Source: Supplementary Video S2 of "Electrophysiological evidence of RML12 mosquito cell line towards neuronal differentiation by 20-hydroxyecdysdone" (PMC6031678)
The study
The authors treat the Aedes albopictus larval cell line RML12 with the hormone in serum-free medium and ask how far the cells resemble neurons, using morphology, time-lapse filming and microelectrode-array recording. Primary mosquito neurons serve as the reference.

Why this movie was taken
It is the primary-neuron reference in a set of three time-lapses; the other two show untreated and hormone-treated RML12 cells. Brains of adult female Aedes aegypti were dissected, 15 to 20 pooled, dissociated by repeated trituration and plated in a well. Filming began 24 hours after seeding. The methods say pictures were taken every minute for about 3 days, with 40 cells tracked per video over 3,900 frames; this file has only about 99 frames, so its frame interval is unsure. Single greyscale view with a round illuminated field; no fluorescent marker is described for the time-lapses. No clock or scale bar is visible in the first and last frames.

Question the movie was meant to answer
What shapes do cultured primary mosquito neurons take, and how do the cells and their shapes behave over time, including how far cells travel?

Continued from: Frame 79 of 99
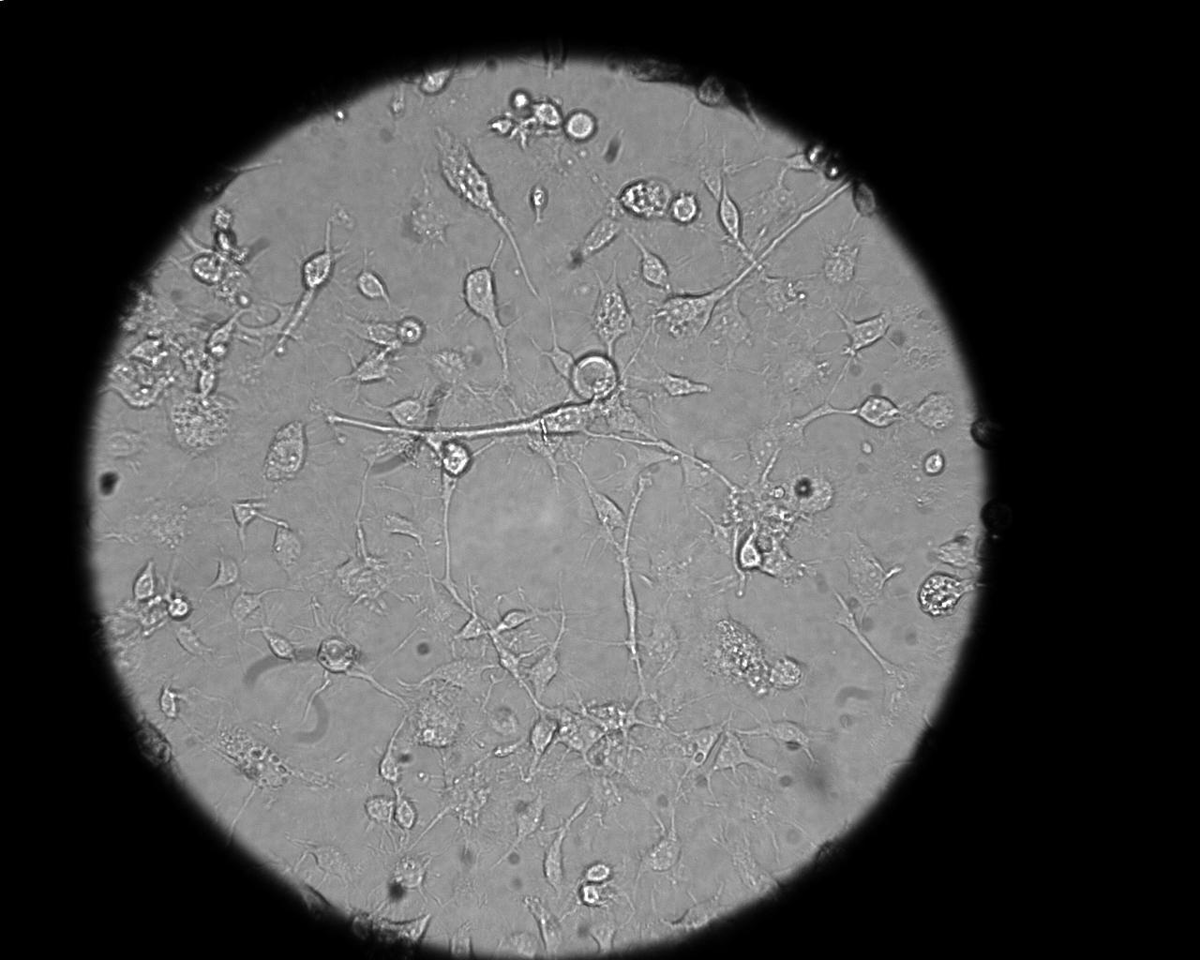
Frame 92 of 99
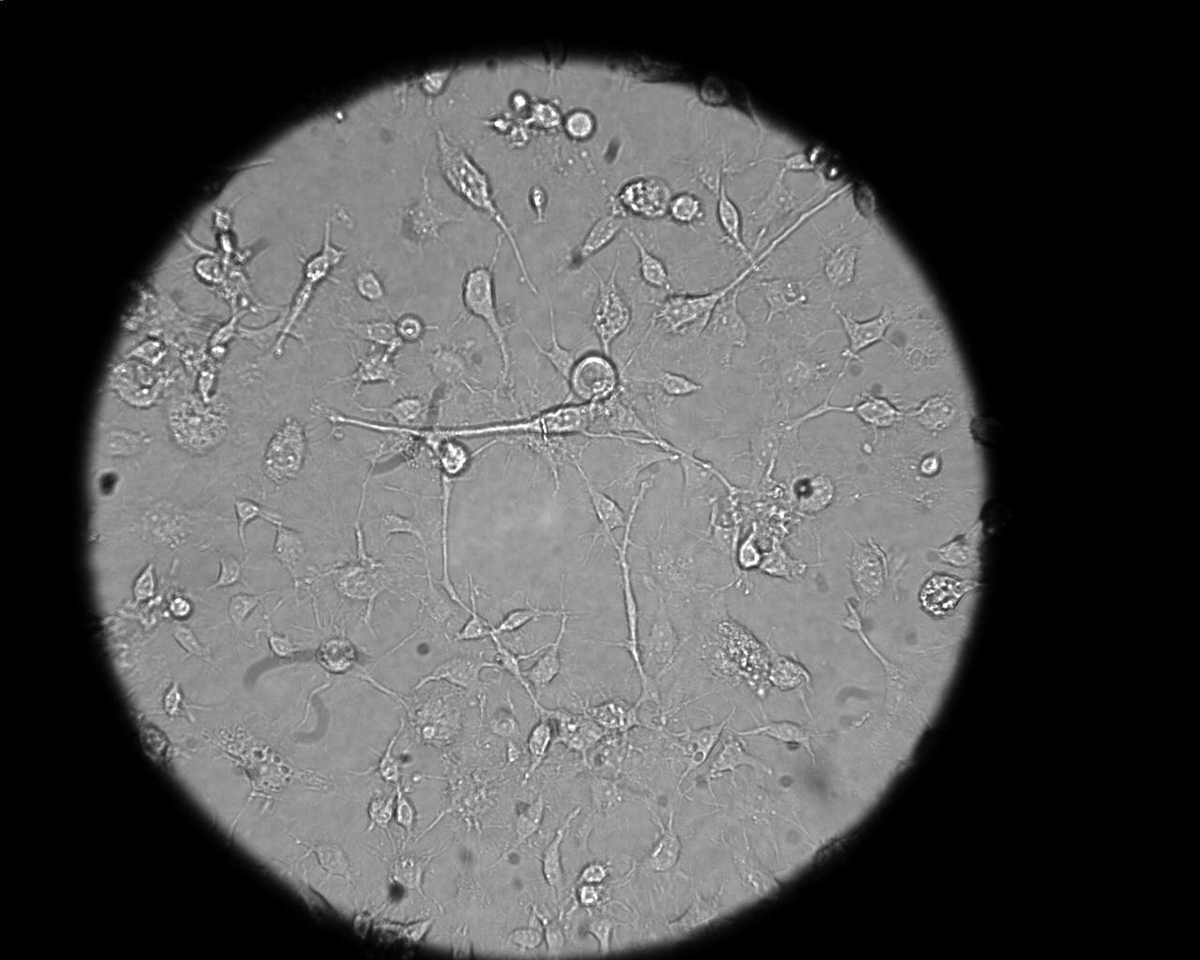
The cultured cells keep trimming some processes while sprouting others, with no somata clearly migrating. Retraction is plainest in small cells: the oval cell left of the teardrop neuron lengthens its point into a tail and then draws it in, and the spindle right of the large round cell shortens its outer end further. The shaft that parted from the clump gathers its free end into a small, forked body above a fainter fan, which strengthens the case for a separate spindle cell. The flat cell beside it contracts into a compact oval; its spur first broadens into a spray of spikes and then becomes a folded ridge along its outer edge, as a ruffle would.

The paired cell's bridge still holds but is pinched where it leaves the soma. Other cells grow. At the base of the clump the fan of fine processes draws together into a single long process toward the vertical cable. The cell against the large granular body right of the lower cables draws out a tail, the lower-left granular cell puts down short, foot-like branches, and one of the touching pair near it becomes spiky. Near the upper-left rim, a bipolar cell's soma narrows while its lower process swells, perhaps as cytoplasm shifts into it. Local actin turnover and adhesion could explain this mix. The teardrop neuron and main cables persist.

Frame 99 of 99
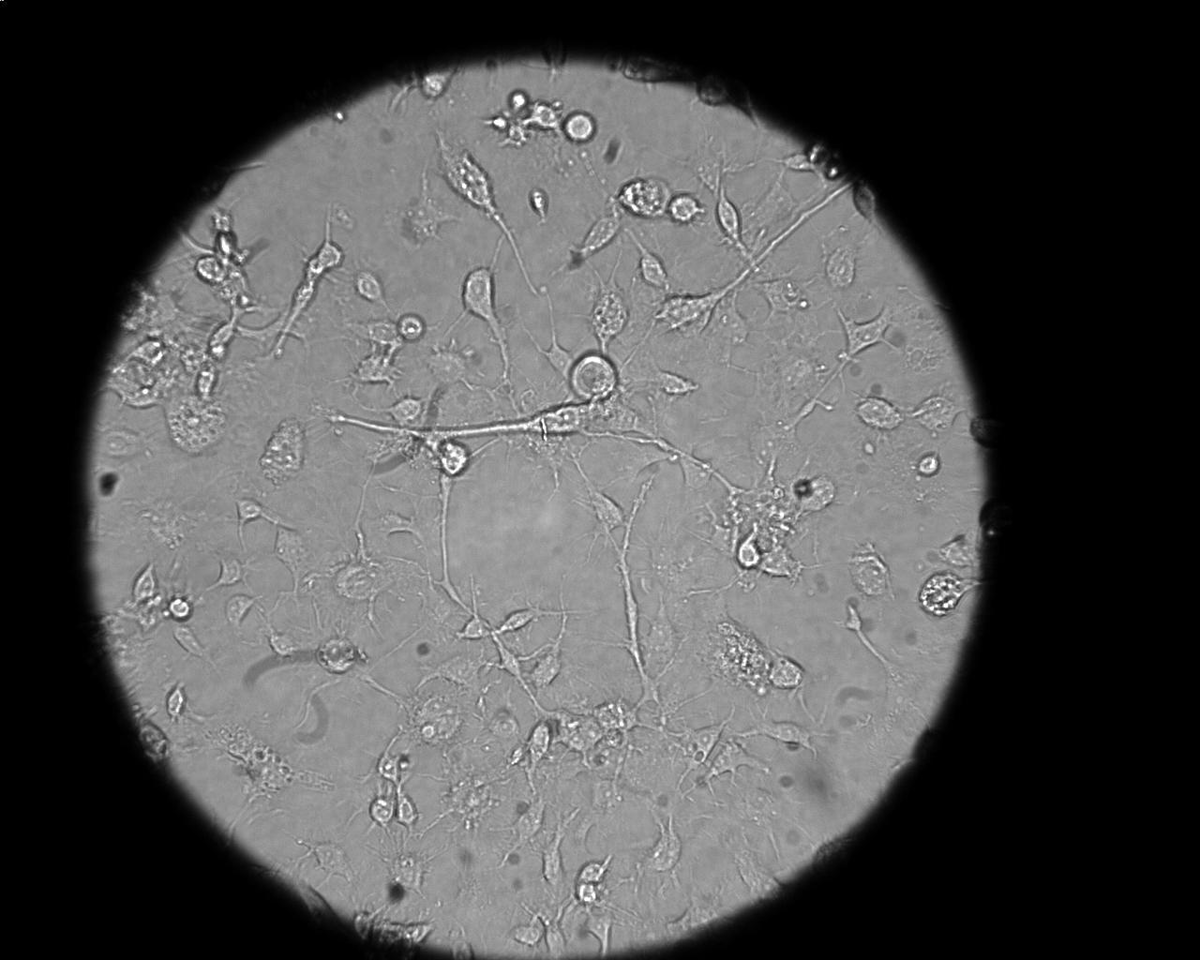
The cells end the movie still exchanging one process for another around anchored somata. The nearer of the paired cells lets go of its bridge: before mid-interval a gap opens beside its now smoother, oval body. A short forked remnant with a bulbous tip is left hanging from the star-shaped cell's strand, its other branch still pointing at the beads near the flat cell. Tension with weakening adhesion probably released the pinched end, since the remnant stays taut while the soma hardly moves. The neck between the two paired cells survives.

At the base of the granular clump, the long process reaching toward the vertical cable straightens and thickens, mainly along its outer half, while its tip gains little ground. The stub with the bright knob beside it folds back and shrinks. This looks like consolidation of one branch as another is withdrawn. The oval cell left of the teardrop neuron regrows a fine point, while the upper-left bipolar cell's soma rounds and shifts slightly along its axis, leaving a separate swelling in the process below.

The teardrop neuron and main cables outlast the movie. This culture therefore looks like stationary somata with changeable fine processes; without markers or recordings, neuronal identity and synapses remain unproven.

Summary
The cells had attached and grown processes before filming began, so the movie shows maintenance and remodelling, not initial outgrowth. The interval is unsure: 99 frames spread over three days would give about 45 minutes a step. Individual spikes can be followed through several successive frames, though, and many filopodia of fly growth cones last under 8 minutes while some exceed an hour (PMC4728134), so steps of minutes are also possible. Adhesion and microtubule-filled shafts probably anchor somata and thick processes, while actin turnover and actomyosin pulling reshape tips.

The central teardrop neuron and main cables last from frame 1 to 99. A flat, branched cell's arm spans to the nearer of two paired cells at the start, is lost by frame 27, and re-forms by 40. By 53 it is a continuous bridge, also tied to a star-shaped cell. The flat cell's side thins to beads by 66, but the bridge holds until about frame 94, when the paired cell lets go and leaves a forked remnant. Between frames 27 and 40, paired strands near the upper-right rim part. The shaft near the granular clump has a gap by frame 66, then shortens through 99. New growth continues: a process from the clump's base extends from about frame 72 and has thickened by the end.

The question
The movie answers this partly. The shapes are clear in frame 1: teardrop cells with one neurite, bipolar spindles, star-shaped multipolar cells, a radiating round cell, and broad, flat cells that may be glia. Later frames show that major processes can persist while fine ones grow, retract and change partners, and that individual cells shift between round, spindle and branched forms. Somata move little: 22 followed from first frame to last shifted by a median of about an eighth of a soma length, and the farthest, a loose round cell, by about two-thirds. Without a scale bar or reliable interval, I cannot give distance in micrometres or speed. Without markers, which cells are neurons remains unproven, and contacts cannot be called synapses.

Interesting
The paired cell's lost process left a forked remnant on the star-shaped cell's strand (frames 92 to 99). This could be breakage under tension, or shedding like that seen in axon pruning elsewhere. Loss of the process is fairly sure; the remnant's origin is not. Membrane labelling of single cells and laser cutting would test it.

The upper-left bipolar cell becomes compact by frame 79, then shows a shifted soma and a separate swelling along its process by 99. Cytoplasm, or possibly the nucleus, may be moving. The shape change is clear, the cause a guess; a live nuclear dye and microtubule inhibitors would distinguish these.

The thick cables barely change while neighbouring processes turn over. They may be stable neurite bundles, or tracheal tissue carried over from the brain. Persistence is certain, identity is not. Anti-HRP and tubulin staining, Repo for glia and a chitin probe for trachea would help.

